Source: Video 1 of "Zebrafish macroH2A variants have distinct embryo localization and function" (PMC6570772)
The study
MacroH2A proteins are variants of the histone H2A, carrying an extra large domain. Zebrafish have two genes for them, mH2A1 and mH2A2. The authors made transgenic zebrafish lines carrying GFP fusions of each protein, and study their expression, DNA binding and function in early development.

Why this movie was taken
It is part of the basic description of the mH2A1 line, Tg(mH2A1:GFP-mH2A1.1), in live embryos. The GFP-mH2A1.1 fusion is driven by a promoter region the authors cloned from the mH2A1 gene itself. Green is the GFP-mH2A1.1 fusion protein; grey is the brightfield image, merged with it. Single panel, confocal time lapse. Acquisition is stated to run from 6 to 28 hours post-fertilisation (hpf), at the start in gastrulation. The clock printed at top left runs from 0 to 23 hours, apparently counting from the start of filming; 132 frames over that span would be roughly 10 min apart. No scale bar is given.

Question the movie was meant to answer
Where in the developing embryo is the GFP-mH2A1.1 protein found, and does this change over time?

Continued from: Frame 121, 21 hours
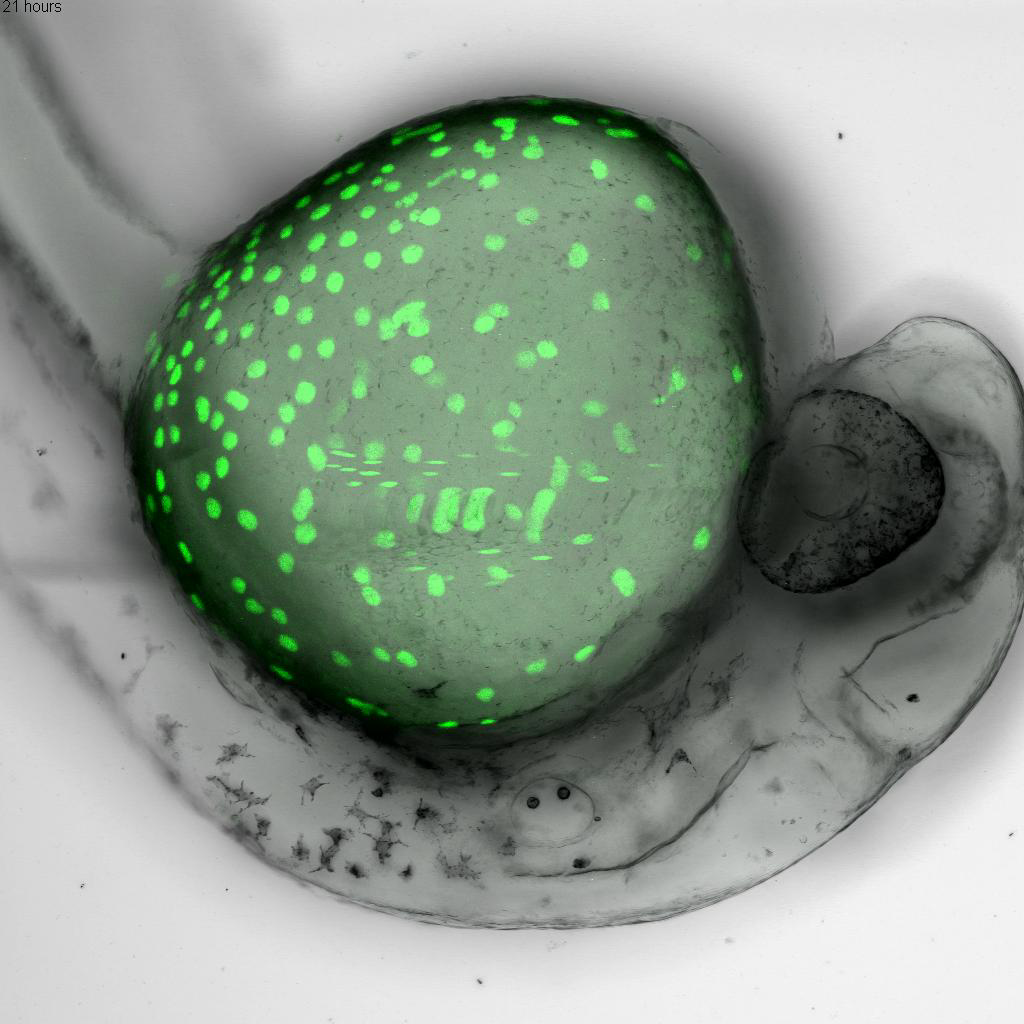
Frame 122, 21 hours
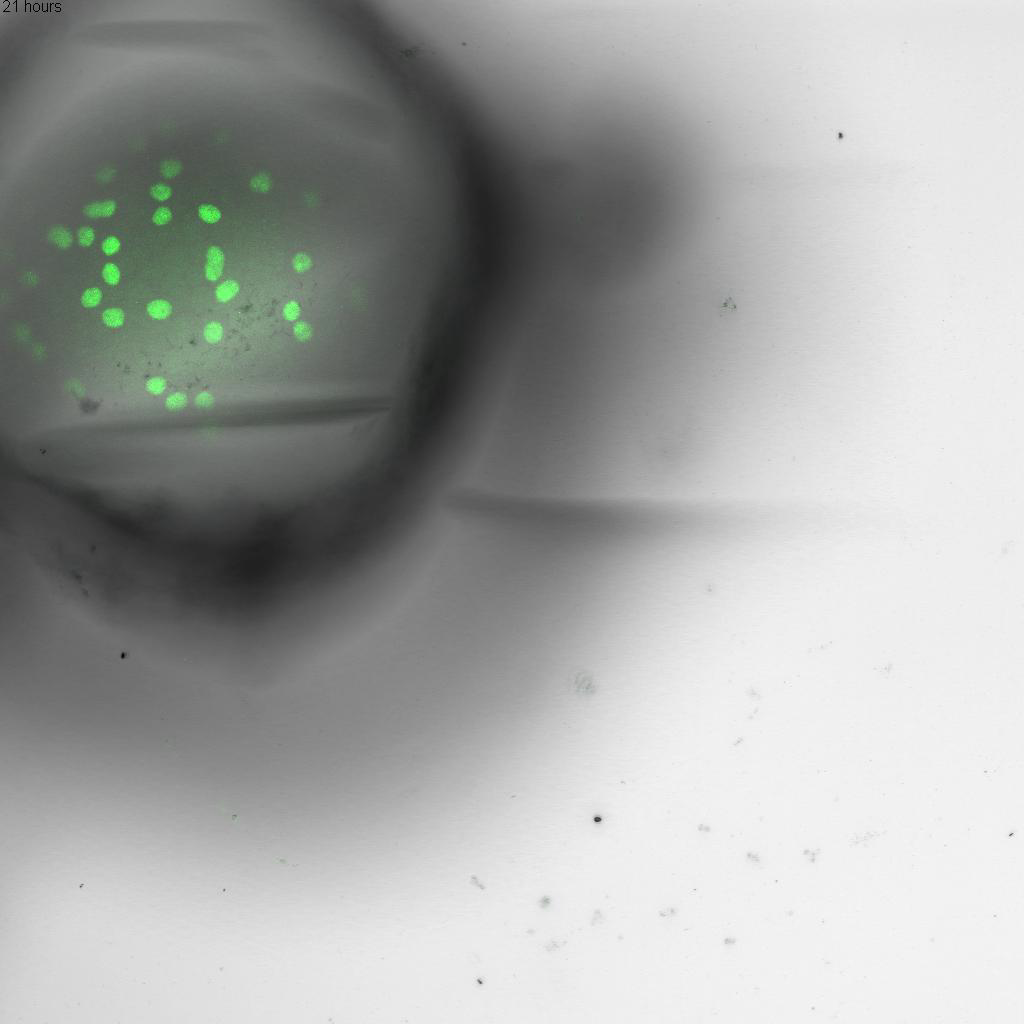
The embryo has shifted position bodily within the same clock hour, most likely propelled by its own muscles. Its yolk now lies partly outside the field and the head is no longer recognisable, yet several fixed specks around it keep their places, so the embryo moved rather than the stage. At about 27 hpf zebrafish motor circuits are moving from coiling toward brief swimming bursts, which could supply enough thrust; a passive slip or nudge cannot be excluded. Narrow dark bands across the yolk and beside it suggest it was still twitching as it was scanned.

The yolk now appears tipped and at a different height, so only one patch of syncytial nuclei is sharp, fading outward as the surface curves out of focus. The lower count therefore does not show nuclear loss. GFP-mH2A1.1 remains bright in these rounded nuclei, which fits the earlier slivers being motion distortion. The surrounding body is too blurred to test for expression there.

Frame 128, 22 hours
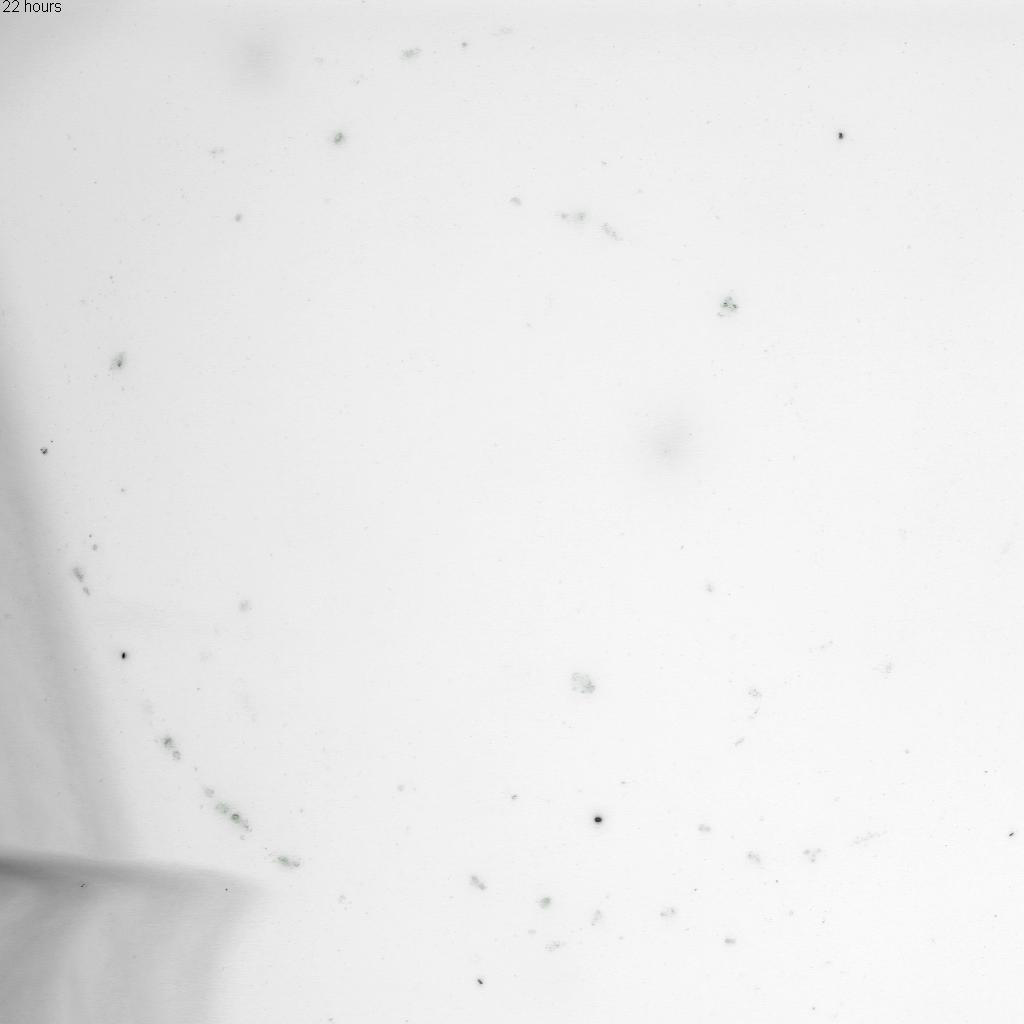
The embryo is now moving far enough to leave and re-enter the field, ending almost wholly outside it. It disappears, returns with its pigmented body streaked by motion, briefly regains nearly its earlier yolk pose, then shifts and turns until blurred, dark rounded structures, probably eyes, come into view before it leaves again. Fixed specks keep their places throughout, and these repeated trips favour self-propulsion over the single slip or nudge I left open. At about 28 hpf, zebrafish spinal circuits are becoming able to drive swimming, but this sampling cannot separate swimming from strong coiling.

On that return, the same constellation of GFP-mH2A1.1-positive syncytial nuclei reappears, with a rod-shaped nucleus still unsplit, so these nuclei neither divided nor lost their signal detectably while out of view. Dark, elongated melanophores are sharp in one pass, and the pigmented tissue around them shows no clear labelled nuclei. The current frame holds only a blurred body edge, possibly tail or fin fold, so its lack of signal says nothing about expression.

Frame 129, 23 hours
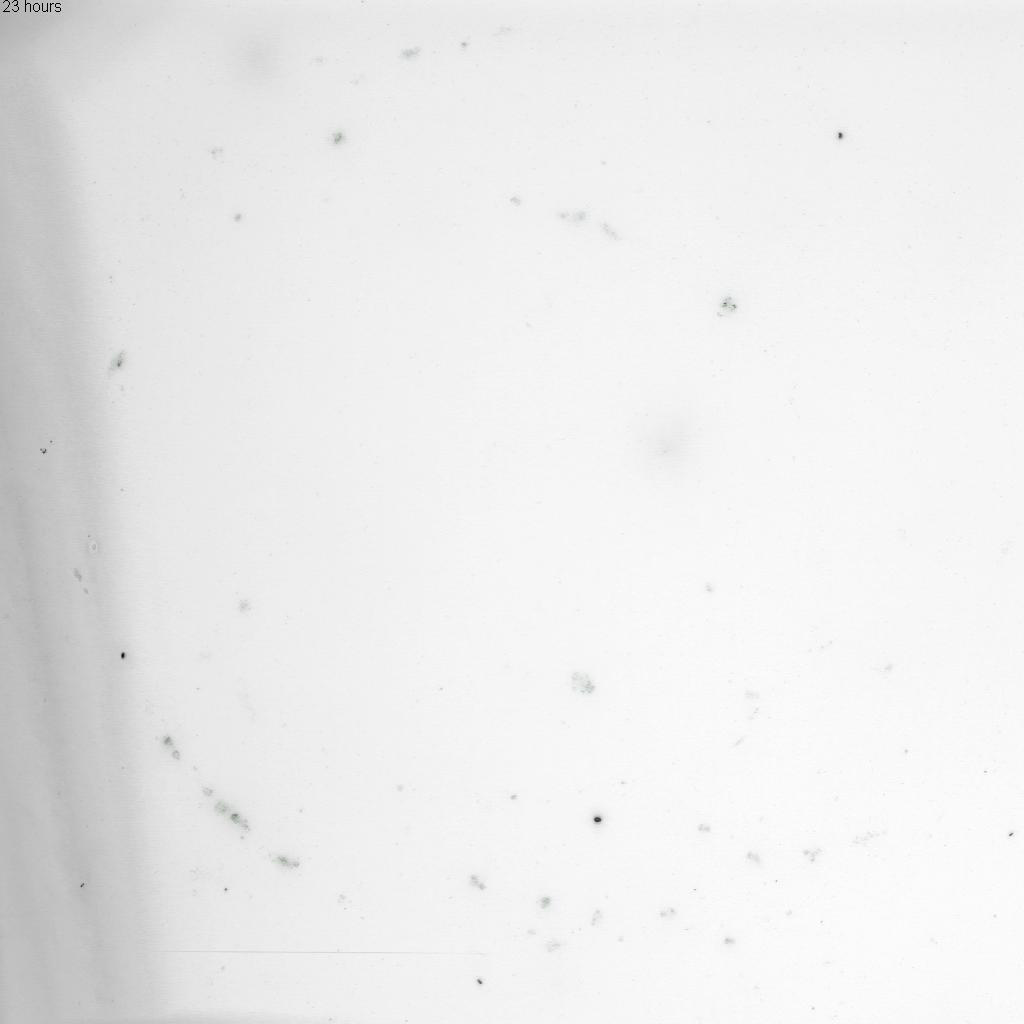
The embryo remains almost wholly outside the field, so this last interval says little about its development. A blurred edge, probably part of its body, now runs smoothly along the side of the field, where the previous frame showed a slanted edge broken by an abrupt step. The fixed specks stay put, so the edge itself moved. That step probably records a twitch during scanning, while the smoother edge suggests the embryo was mostly still for this one. This is consistent with intermittent motor activity near 28-29 hpf, though passive drift between frames is also possible.

No GFP-mH2A1.1-positive nuclei are recognisable, because the yolk is out of view; the specks are stationary debris, not nuclei. The last informative views, earlier in clock hour 22, therefore stand: throughout the movie, detectable fusion stayed chiefly in the non-dividing yolk syncytial nuclei. Weak or late expression in embryonic tissues cannot be excluded.

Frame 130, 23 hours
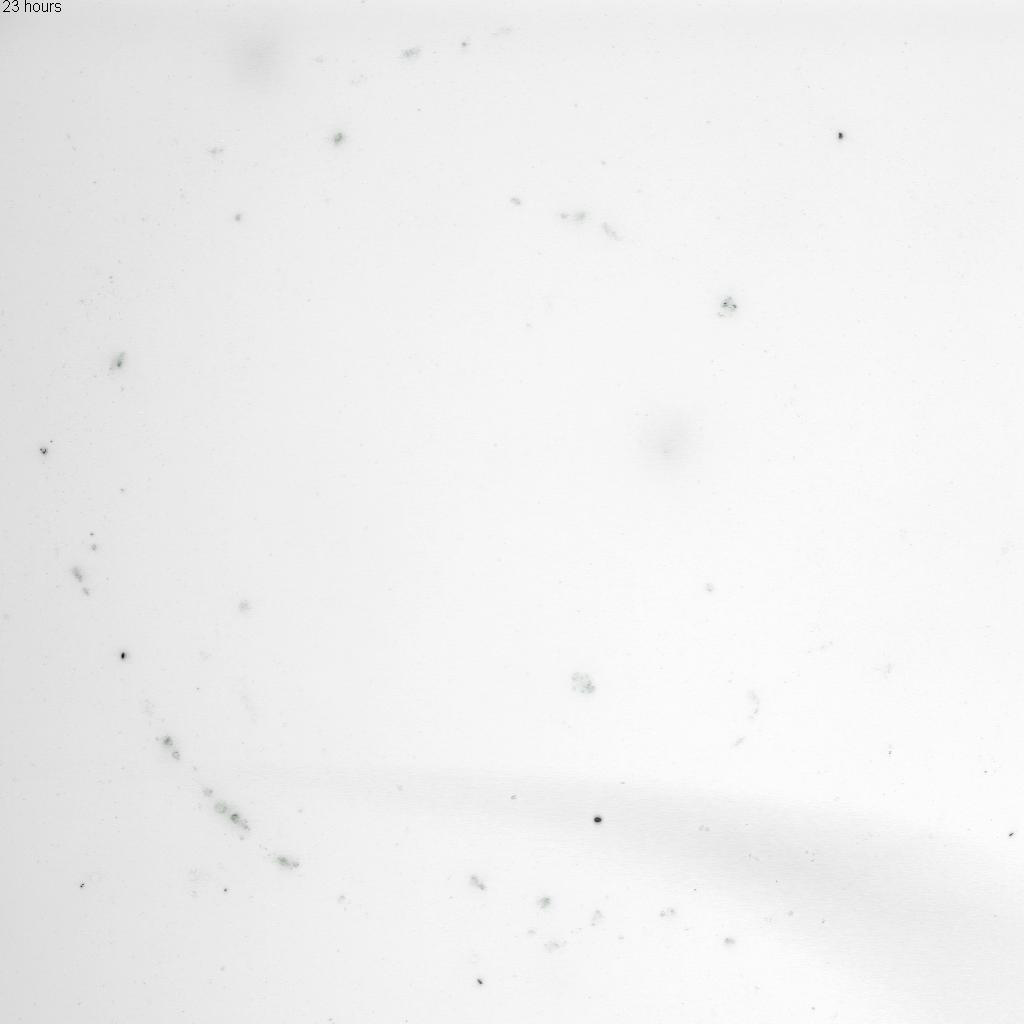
The embryo is still changing position, but almost all of it remains outside the field. The broad, blurred edge along one side has gone, and a fainter shadow now enters from the opposite lower side, curving and tapering to a thin end. This is probably the tail or another out-of-focus part of the body. The fixed specks hold their places, so the embryo moved rather than the stage. Self-propulsion remains the likeliest cause near 28-29 hpf, although drift is possible and two sampled frames cannot reveal the stroke. The taper may also be partly shaped by movement during scanning.

A few clumps among the specks carry a weak signal in the GFP channel. They stay fixed while the embryo moves, so they are not its syncytial nuclei; autofluorescent debris or residue left by the embryo is more likely. This view therefore adds nothing about GFP-mH2A1.1 in yolk or embryonic tissue.

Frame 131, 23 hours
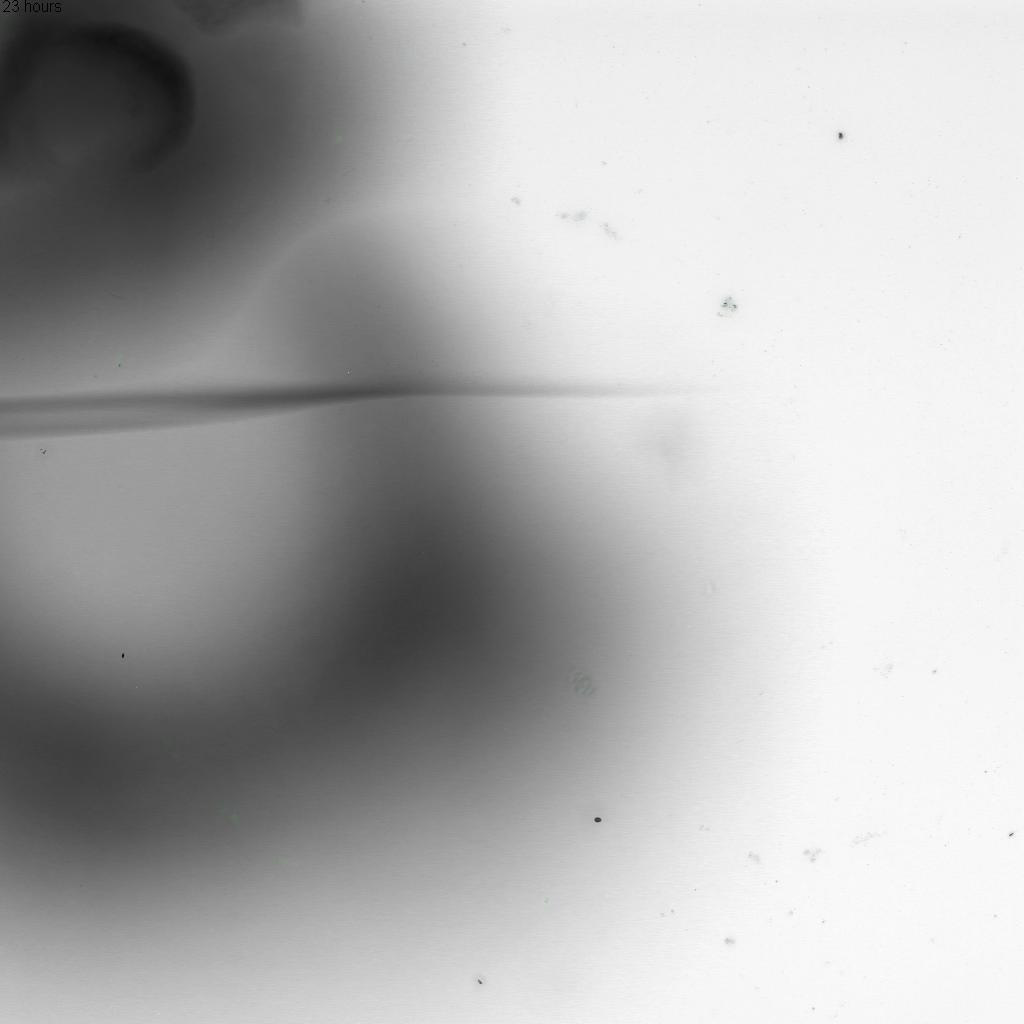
The embryo has swung back into the field, almost certainly under its own muscle power: a large body returns while the specks around it keep their places, so drift looks less likely than before. It lies far out of focus. A broad dark ring with a pale centre is probably the yolk ball, and a sharper dark arc beyond it probably the pigmented rim of an eye, though a folded body edge could look similar. A thin streak, confined to a narrow band and tapering beyond the body's shadow, is probably the tail or trunk caught in a twitch much briefer than one scan. Zebrafish near 29 hpf can show such bursts, but one frame cannot separate coiling from swimming.

No GFP-mH2A1.1-positive nuclei are recognisable even over the presumed yolk. With the syncytium so defocused, this does not show loss of the protein. The few faint signals match the positions of the earlier fixed debris, so they are not new expression.

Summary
The yolk syncytial layer is a shared cytoplasm around the yolk; in zebrafish generally its nuclei stop dividing before gastrulation, help drive epiboly and later process yolk. In this movie, GFP-mH2A1.1 marks those nuclei while the largely unlabelled embryo forms over them. At clock 0 hours (about 6 hpf), labelled nuclei lie on the bare yolk beside the blastoderm margin and beneath its cap; over the next hour and a half nuclei and yolk haze brighten. By 3 hours epiboly has finished, gathering marginal nuclei at the closing vegetal pole, and a dorsal axis has formed. Somite boundaries appear from about 5 hours and spread tailward; the tailbud protrudes by 8 hours. From 10 to 12 hours a groove shapes the yolk extension, taking labelled nuclei with it. Pose changes from 12-13 hours onward fit spontaneous coiling. Paired ears with two otoliths each are clear by 14 hours, branched melanophores by 19 and a heavily pigmented eye by 21. From late clock 21 hours the embryo moves bodily, probably by its own muscles, and repeatedly leaves the field.

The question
Partly answered. Detectable GFP-mH2A1.1 is chiefly in yolk syncytial nuclei from clock 0 hours until their last recognisable view in clock hour 22. The 0 hour frame identifies them best, because many sit beyond the blastoderm margin; 8 hours shows unlabelled somites and tailbud, and 21 hours an unlabelled brain, eye and ear. In the sister GFP-mH2A2 line the same tissues fluoresce clearly, so such tissues can show a macroH2A fusion, although imaging settings may differ. What changes here is mainly the nuclei's distribution as the yolk is covered and reshaped, plus an early rise in signal within the syncytium. That rise is credible because the surrounding medium stayed constant. A single drop around 1 hour, in which the medium darkened too, most likely reflects changed settings, and brightness cannot be compared across it. Embryonic tissue shows only a faint, even tint without nuclei, so weak, deep or late expression cannot be excluded, and the defocused final hour tests nothing. A cloned promoter may also miss endogenous expression.

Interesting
First, some syncytial nuclei are rods or lobed and stay unsplit for hours (8 hours; another view at 14). They could be polyploid, incompletely separated or abutting nuclei. I am fairly sure the shapes are real, since they persist in steady poses, but unsure of the cause. Nuclear-envelope labelling, DNA quantification and high-resolution imaging would distinguish these.

Second, nuclei on the yolk ball moved past the groove onto the forming extension (10-12 hours), suggesting that syncytial surface flows or is redrawn there. I am moderately sure, because nuclei at the two ends separate, which turning alone cannot explain. The syncytium may take an active part: knocking down Rbp4, which it expresses, shortens the extension [PMC2198918]. Membrane and cytoskeletal markers in an immobilised embryo, with local actomyosin inhibition, could test the mechanism.

Third, diffuse signal starts strongest near the margin at 0 hours and spreads over the bare yolk by 1 hour, rising about threefold far from the margin. This favours fusion protein made in the external syncytium and moving through the shared cytoplasm before chromatin takes it up; fixed yolk autofluorescence should not spread, though it may supply the flat haze that remains later. I am moderately confident. Unlabelled siblings, free-GFP controls and photobleaching of single nuclei would separate a mobile pool from background and measure exchange.

